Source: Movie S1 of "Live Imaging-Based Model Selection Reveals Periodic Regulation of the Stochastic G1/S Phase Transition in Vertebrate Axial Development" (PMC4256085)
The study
The authors film living zebrafish embryos carrying a fluorescent cell cycle indicator, score the cell cycle phase of individual notochord cells over time, and compare the data with mathematical models of how the G1/S transition is regulated as the body axis grows.

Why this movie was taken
It is part of the basic description of cell cycle phase in the developing notochord. The embryo is from the Cecyil line, which expresses zebrafish Fucci; no other treatment is described beyond mounting in agarose with the anaesthetic tricaine. Nuclei in G1 are red (mKO2-zCdt1) and nuclei in S/G2/M are green (mAG-zGeminin). Single panel: confocal optical slices of a mid-sagittal section of the posterior part of the embryo, anterior left, posterior right, dorsal up, ventral down. In such sections, notochord cells lie in an upper and a lower column along the body axis. Images were recorded every 2.5 min, so 120 frames would cover about 5 h if none were skipped (not confirmed). No clock or scale bar is visible; the exact stage is not stated.

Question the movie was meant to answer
Which cell cycle phases do notochord cells show at different positions along the body axis, and does this change as the embryo develops?

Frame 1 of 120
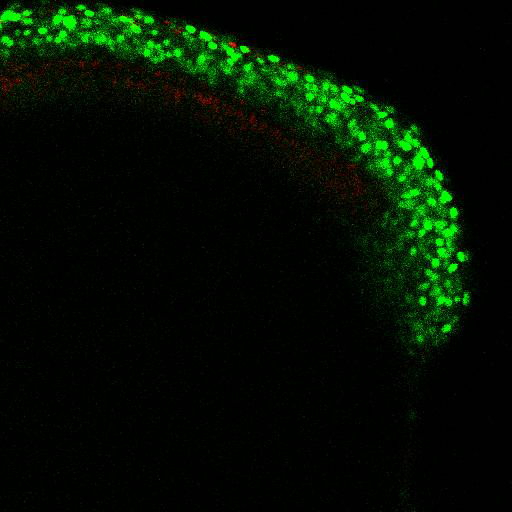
The posterior body of this embryo is still being built. In zebrafish, tail bud progenitors supply the back end of the axis, and notochord precursors join a rod beneath the neural tissue, where they stack and later vacuolate. Fucci reads each cell's cycle phase through timed proteolysis: mKO2-zCdt1 accumulates in G1 and is destroyed once S phase begins, while mAG-zGeminin builds up through S/G2/M and is cleared by APC/C from late mitosis through G1. The experiment asks whether notochord cells change phase according to their position along the axis, and whether that pattern shifts as the axis grows.

At this moment the tissues appear to be in different cycle states. Crowded geminin-positive nuclei fill the dorsal band, probably the neural primordium, and continue around the tail bud. That fits cells with a short G1, but geminin also marks G2, and division is reported to be infrequent in the zebrafish tail bud (PMC13615686), so many of these cells may be lingering in S or G2. Beneath the band, a thin Cdt1-positive strand lies where the notochord should be, suggesting that many of its cells are in G1. It broadens posteriorly into a faint Cdt1 group next to the geminin-positive tail bud, so cells may already be in G1 as they join the rod. The Cdt1 signal is weak, perhaps because mKO2 matures slowly or the tissue lies deep, and the upper and lower columns cannot yet be scored cell by cell. The yolk below is unlabelled.

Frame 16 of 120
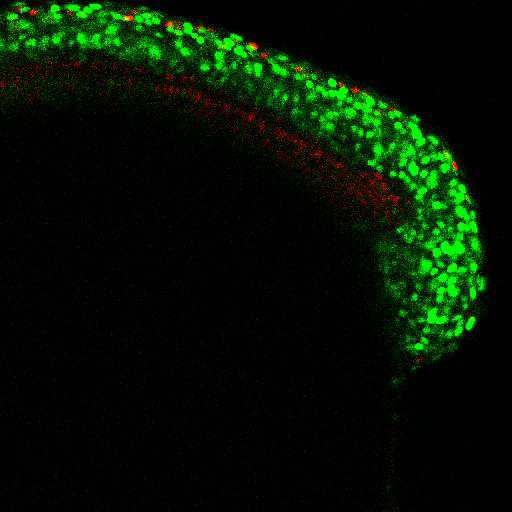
The notochord is lengthening at its posterior end, with its newest part largely in G1. Over about 37 min, if no frames were skipped, the tail bud bulges farther back and the Cdt1-positive strand follows it, staying against the geminin-positive tissue. Its posterior end is now the broadest, clearest Cdt1 domain: notochord precursors seem to be in G1 already where they join the rod. The border is fairly sharp, so phase probably follows tissue identity, perhaps through a cyclin-dependent kinase inhibitor that delays S phase. Rising Cdt1 would fit a lengthening G1 with reporter building up, but geminin nuclei also look clearer, so a focus shift may contribute.

Along the dorsal surface, scattered Cdt1-positive cells become more evident, probably epidermal or enveloping-layer cells in G1. The neural band and tail bud remain mostly S/G2/M. Few notochord nuclei can be scored singly.

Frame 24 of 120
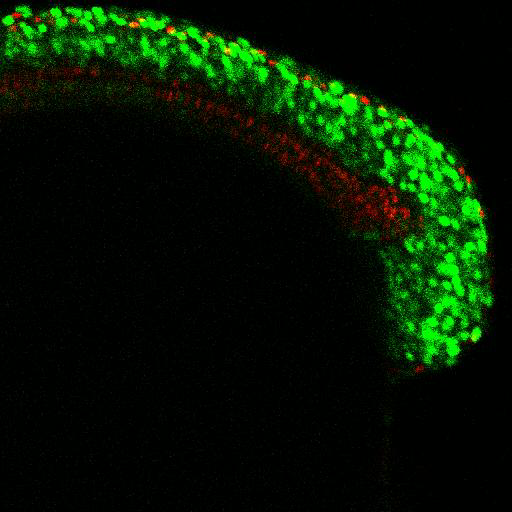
Newly formed notochord cells appear to be holding in G1. Over about 20 min, Cdt1 rises gradually in the broad posterior end of the rod until many nuclei there can be told apart, and none clearly switches to geminin. Because mKO2-zCdt1 is destroyed once S phase begins, its rise suggests that these cells remain before G1/S and the reporter keeps accumulating; slow mKO2 maturation could add to this. A cyclin-dependent kinase inhibitor remains a plausible brake, but nothing here tests it. The last step is partly a focus change, since geminin nuclei also become larger and brighter across the embryo.

Cdt1 is weaker in the anterior notochord, which could mean less reporter, fewer G1 cells or greater depth. Faint geminin in a few nuclei there, one of them lying between Cdt1 nuclei of the rod, hints that some older cells have already entered S phase, though the signal barely exceeds background. The notochord tip still abuts geminin-positive tail bud cells and shifts slightly posteriorly with them, so the phase boundary persists as the axis extends. Separate upper and lower columns are still hard to score.

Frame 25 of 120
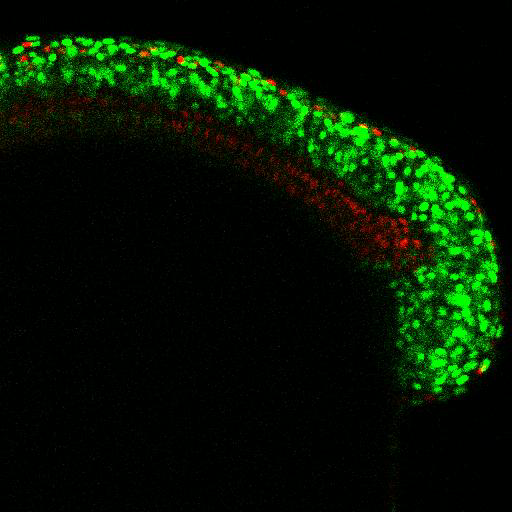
The notochord keeps its G1 state over this single interval (about 2.5 min if no frame was skipped), and no cell can be seen crossing G1/S. The dorsal tissue, notochord and tail bud all move together in nearly the same direction, so the embryo or stage has shifted. This displacement should not be counted as axis elongation, which cell rearrangement and growth could not produce so quickly across every tissue at once.

The Cdt1-positive tip of the notochord still abuts the geminin-positive tail bud, and the same weaker strand runs anteriorly. A few posterior notochord nuclei, and a short row along the rod's dorsal edge, stand out more clearly. The section has probably moved slightly in depth, since mKO2-zCdt1 is unlikely to accumulate that much in minutes. The row may belong to the upper notochord column, but the lower column is not resolved well enough to compare their phases.

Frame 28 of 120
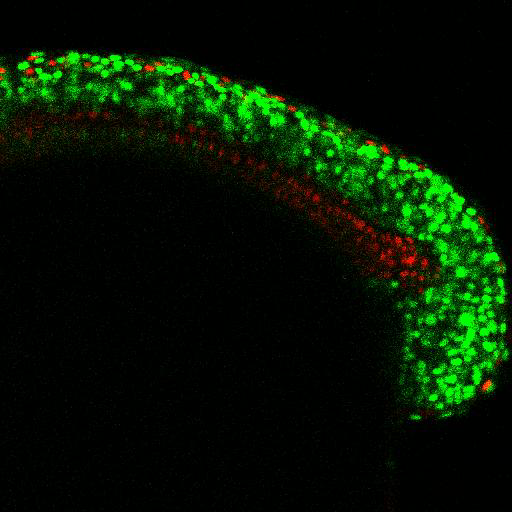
The newest notochord cells stay in G1 through this short interval (about 7.5 min if no frames were skipped). Nuclei in the broad posterior end keep their mKO2-zCdt1 and separate more clearly from one another, and none visibly loses it or gains geminin. That is what a sustained G1 would look like, but a few minutes cannot measure its length. The sharper nuclei probably reflect a small change in optical depth, because the whole embryo is still drifting ventrally.

Cdt1-positive nuclei now form a more regular line along the dorsal edge of the rod, supporting an upper column mostly in G1. Toward the tip, a few Cdt1 nuclei also resolve near the ventral edge, so G1 is not confined to the upper cells there.

At the tail bud surface, overlapping geminin and Cdt1 signals give way to mainly Cdt1. Since G1/S entry would shift the balance toward geminin, two neighbouring superficial nuclei moving relative to the section is more likely than a phase change.

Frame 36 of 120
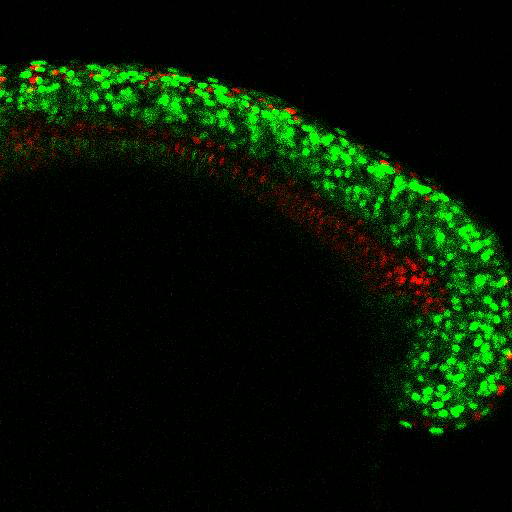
The posterior notochord remains in G1 while the first older cells farther anterior appear to be leaving it. Over about 20 min, if no frames were skipped, a compact group of Cdt1-rich nuclei stays near the rod's end against the tail bud, and no cell there can be followed into S phase. Just posterior to it, a narrow wedge of weaker Cdt1 cells becomes clearer, pointing ventrally into the geminin-positive tail bud. These may be the most recent recruits, which left mitosis too recently to have built up much mature mKO2-zCdt1. Cells already at the border coming into the section are an equally plausible source, because geminin nuclei throughout the tail bud also change pattern midway.

Cdt1 dims and blurs along the rod just anterior to the group, then partly recovers, without geminin rising there, so lost focus is likelier than G1/S entry. Farther anterior, separate Cdt1 nuclei follow one another along the rod, so G1 is not confined to the newest cells. Among them sits a narrow geminin nucleus, and a nearby Cdt1 nucleus is beginning to gain geminin, the overlap expected as a cell crosses G1/S. Faint geminin also starts to pick out narrow nuclei in the oldest part of the rod. Continued ventral drift of the whole embryo still prevents measuring elongation.

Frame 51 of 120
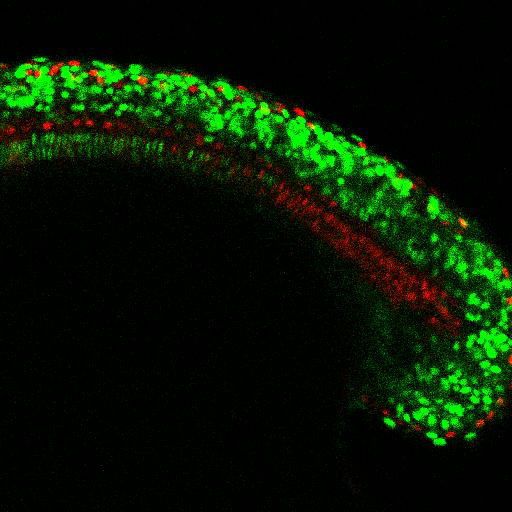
Notochord cells in the anterior part of the rod are crossing from G1 into S phase. Over about 37 min, if no frames were skipped, faint geminin there strengthens steadily into a close series of narrow nuclei set across the axis, as expected of flattened, stacked notochord cells. A few similar geminin nuclei lie farther posteriorly among Cdt1 ones, and at least one of these can be followed as it passes from Cdt1 through an overlap of both reporters toward geminin. Entry is thus spreading tailward cell by cell rather than as a sharp front. Improved focus may make nuclei clearer, but it would not swap the reporters within one nucleus, and the neural tissue above shows only a slight rise in geminin while that of the anterior rod about doubles.

The posterior rod remains Cdt1-positive, so older cells may leave G1 first, perhaps as CDK2 activity overcomes an inhibitory brake.

Rounder Cdt1 nuclei form a spaced row just dorsal to the geminin stack and separate from the notochord's own upper nuclei, so this row could be floor plate. A phase difference between the two notochord columns is not established.

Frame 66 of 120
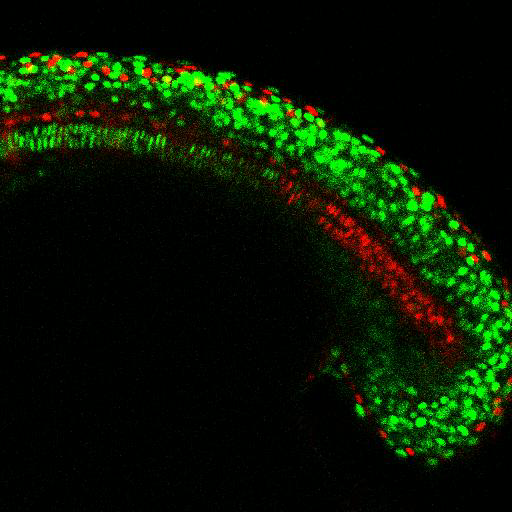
Older notochord cells continue into S phase while the newest ones stay in G1. Over about 37 min, if no frames were skipped, geminin climbs steadily in the anterior stack of narrow nuclei, even as geminin-positive nuclei become sparser in the neural tissue above, so a brighter or sharper image alone does not explain it. A few geminin-positive notochord nuclei now lie farther tailward, where Cdt1-positive cells have become sparse, which supports a scattered, tailward-moving G1/S transition.

In the posterior rod, Cdt1 dips, then recovers and strengthens. The dip affects the whole region and brings no geminin, so it is probably optical; the later rise fits reporter accumulation in held G1, plus sharper focus. The tip advances with the tail bud around the yolk while anterior landmarks shift slightly the other way, consistent with axis extension. G1 thus seems to be a transient stage after cells join the rod.

The rounded dorsal row keeps Cdt1 while the stack below gains geminin, favouring floor plate over upper notochord column.

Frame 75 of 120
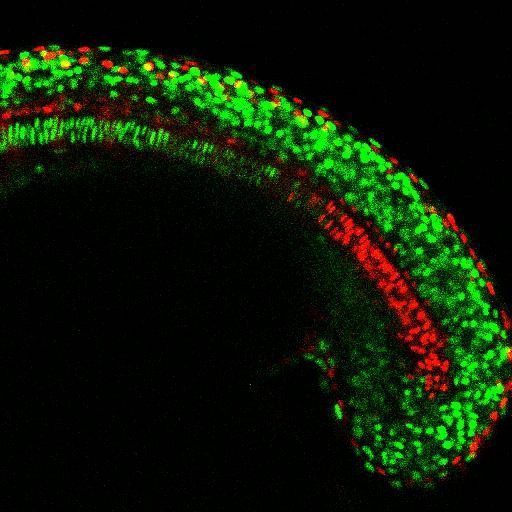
The newest notochord cells remain in G1 while they organise into a stack. Over about 22 min, if no frames were skipped, mKO2-zCdt1 nuclei sharpen along the posterior rod and almost none gains geminin. Much of the Cdt1 rise, about 40%, comes within the first 8 min and then nearly levels off, so the rod has probably come closer to the section rather than making that much reporter. Two columns of Cdt1 nuclei can now be told apart along much of the rod. Near its anterior end the nuclei are narrow and set across the axis, whereas toward the tip they are rounder and several abreast, so intercalation and flattening probably begin before S-phase entry. Holding G1 may keep division from disrupting this, but that is a guess.

The loose Cdt1 group at the tip appears within minutes, too fast for new reporter synthesis, so it probably came into the section. It then advances steadily with the tail bud as the axis extends, still abutting geminin-positive cells.

The anterior stack stays in S/G2/M. Between it and the G1 domain, Cdt1 weakens and a little geminin appears, and a narrow geminin nucleus emerges between two Cdt1 nuclei at the domain's anterior edge, consistent with gradual, scattered S-phase entry moving tailward. Small Cdt1 nuclei dorsal to the posterior rod may continue the floor plate row.

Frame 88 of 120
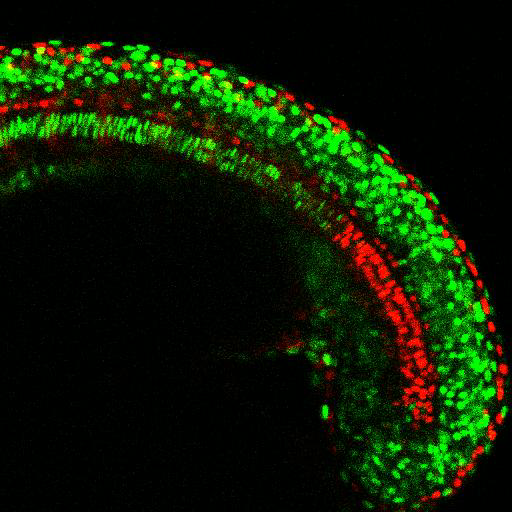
The G1/S transition is moving tailward along the notochord while the G1 zone moves back with the growing tip. Over about 32 min, if no frames were skipped, geminin strengthens in narrow nuclei spanning the former gap between the anterior stack and the G1 domain. A fixed cluster of geminin nuclei nearby hardly moves, while weak Cdt1 cells just behind it give way to geminin, so cells there have entered S phase rather than been displaced. At the zone's anterior edge, single nuclei can be followed as their Cdt1 falls and geminin rises, with both reporters overlapping on the way as expected at G1/S. In one of them Cdt1 drops by almost half and geminin nearly doubles. Neural geminin shows no matching rise.

The tip advances with the tail bud by roughly as much as the G1 zone's anterior limit retreats, so the zone keeps a similar length. This suggests that each cell holds G1 for a limited time after joining the rod, through a timer or positional cue not distinguished here.

Within the zone, the rod keeps about the same width and its upper and lower columns stay resolved behind a broader tip. Both are Cdt1-positive, with no obvious phase difference between them.

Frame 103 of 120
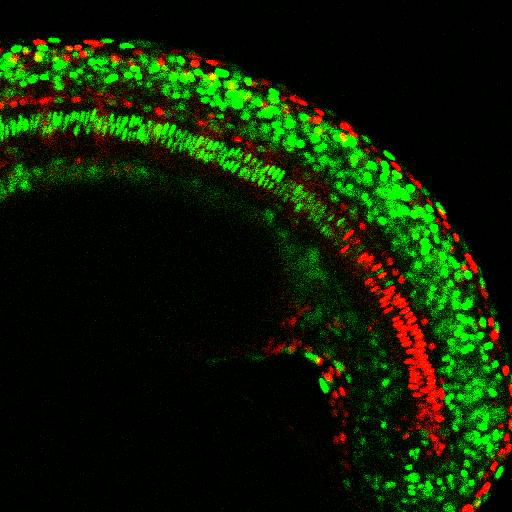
Notochord cells at the front of the G1 zone are now entering S phase in an intermingled, cell-by-cell way. Over about 37 min, if no frames were skipped, the densely Cdt1-positive rod opens there into scattered narrow Cdt1 nuclei with geminin nuclei between them, while geminin strengthens just anterior to it. The order is not strictly anterior to posterior: from early in this interval a lone upper-column nucleus brightens with geminin well inside the G1 zone, then others follow near it, while several Cdt1 nuclei anterior to them have not yet switched. Focus may sharpen individual nuclei, but it would not readily explain opposite changes in the two reporters along the rod. Neighbours probably reach the S-phase threshold at different times, so the moving front is graded.

At the other end, the tip advances with the tail bud, tapering into weaker Cdt1 cells beside geminin nuclei, as expected if recent recruits hold little mature reporter. Both ends of the G1 zone thus shift tailward again, by roughly similar amounts.

Mid-rod nuclei become narrower and set across the axis while still Cdt1-positive, supporting stacking before S phase. Both columns still contain Cdt1 cells. The anterior stack keeps geminin without a visible return to G1, and the rounded dorsal row, probably floor plate, stays mostly Cdt1-positive above it.

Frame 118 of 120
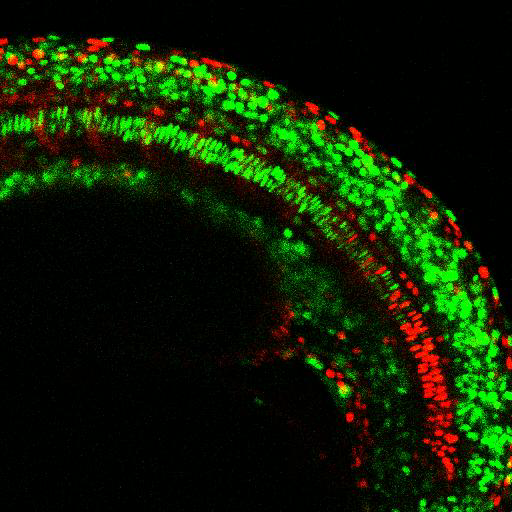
Notochord cells at the front of the G1 zone keep entering S phase, and the mixed region there is broadening. Over about 37 min, if no frames were skipped, geminin strengthens gradually in narrow nuclei just behind the anterior stack. The solid Cdt1 domain opens into alternating Cdt1 and geminin nuclei farther tailward. Single crossings can be followed: within about half an hour, one upper-column nucleus loses most of its Cdt1 as geminin rises several-fold, and a nucleus anterior to it starts the same exchange later.

This opening outpaces the advance of the rod's tip, so the uninterrupted G1 core is shorter, although the whole stretch containing Cdt1 cells is about as long as before. Neighbours therefore leave G1 over a long window, and a few Cdt1 cells lag behind geminin neighbours that joined the rod after them.

In the core, Cdt1 nuclei become more transverse in two adjacent columns, with rounder nuclei toward the tip. Intercalation and flattening thus continue during G1, and the columns show no clear phase offset there.

Gaps in the anterior geminin stack, without clear nuclear Cdt1 replacing it, more likely reflect cells leaving the section than return to G1, since the floor plate row there fades too.

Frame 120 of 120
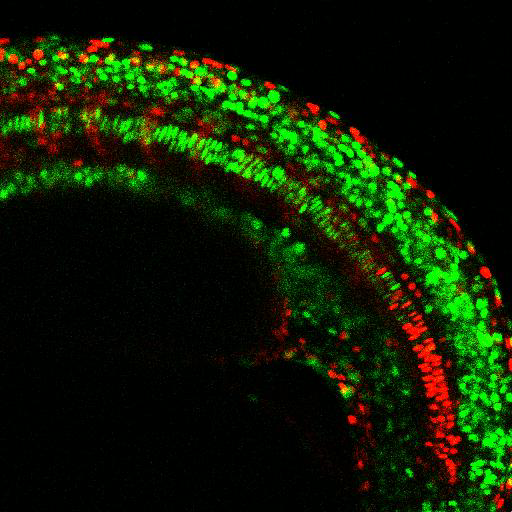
The notochord's phase pattern holds through these last 5 min or so (if no frames were skipped), with no G1/S crossing that can be followed. In the mixed region, the same few nuclei keep their order, a Cdt1 nucleus, several narrow geminin nuclei, then Cdt1 again, so neighbours differ stably on this timescale. The posterior core keeps its two Cdt1-positive columns, and the tip edges back only slightly.

Just anterior to the mixed region, Cdt1 nuclei fade while geminin blurs rather than rises. Farther anterior, geminin dims as diffuse Cdt1 signal strengthens in regularly spaced bands across the stack, probably from neighbouring somite tissue. The section is likely slipping off the midline, so neither change indicates S-phase entry or mitotic exit.

Across the movie, phase broadly follows notochord age: recent recruits hold G1 while stacking, and older cells enter S/G2/M progressively tailward, although some Cdt1 nuclei persist anterior to neighbours that have already switched. Geminin cannot separate S from G2, and no return to G1 was followed, so the length of the later phases remains unknown, as does what times G1 exit.

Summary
The tail bud extends the axis, and the notochord gains cells at its posterior end. Times use 2.5 min per frame, in line with the clock in Movie S2, the authors' per-cell scores, whose order of early and late cells closely resembles this embryo's. During the first hour, a Cdt1-positive (G1) rod sharpens against the geminin-positive tail bud, with only weak geminin anteriorly. Between about 1.5 and 2 h, narrow anterior nuclei, stacked across the axis, become geminin-positive, a few of them amid Cdt1 neighbours, so older cells enter S phase. From 2 to 3.6 h, geminin strengthens and spreads tailward while the G1 zone moves back with the growing tip. From about 3.8 h, some nuclei well inside the zone switch before more anterior ones, and a broad mixed region forms. Several nuclei can be followed through the exchange, Cdt1 falling as geminin rises over about 20 to 40 min. While in G1, cells sit in two columns behind a broader tip. The simplest reading is that each recruit holds G1 for a limited but variable time, then enters S/G2/M. A Cdk inhibitor that declines with cell age could do this, but the movie does not test it. Drift and focus changes limit longer tracking.

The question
The movie answers it for the overall pattern and for some single cells. Posterior notochord cells are in G1, anterior cells are in S/G2/M, and a mixed zone lies between them. The pattern changes with development: the anterior rod is weakly labelled in frames 1 and 25, geminin-positive in frame 51, and the geminin domain reaches much farther tailward in frames 88 and 120. The G1 zone stays next to the tip, so phase broadly follows time since joining the rod or distance from the tail bud, which move together here, but not strictly, because some Cdt1 cells lag behind geminin cells posterior to them. The image alone does not rank the columns; in Movie S2 the lower column is ahead by 2 to 8 of 50 cells at the times sampled. S and G2 cannot be separated, and no division or return to G1 was followed.

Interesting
1. The anterior stack stays largely geminin-positive from frame 51 to 120, nearly 3 h. In Movie S2, eleven cells already past G1/S at the start stay so for 5 h, and no scored cell returns to G1. This could mean a long S or G2, or a G2 hold before vacuolation. I am fairly sure of the persistence, less of the phase. EdU pulses, phospho-histone H3 staining and tracking in volumes would test it.

2. Cells stack and lie in two columns while still in G1 (frames 66 to 120). G1 may protect intercalation from division, or the two may simply coincide. The order is moderately sure; causation is a guess. Forcing early S phase in notochord cells with cyclin E, or delaying it with p27, and measuring stacking would separate these.

3. A mostly Cdt1-positive row, probably floor plate, lies just dorsal to the geminin-positive stack (frames 51 and 88), with a few geminin nuclei in it later. Floor plate cells are known to enter S phase in a mosaic way along the axis (PMC12309693), so adjacent midline tissues may time G1 separately despite shared signals. I am moderately sure of the phase difference, less of identity. A floor plate reporter combined with Fucci, then Hedgehog inhibition, would test both.

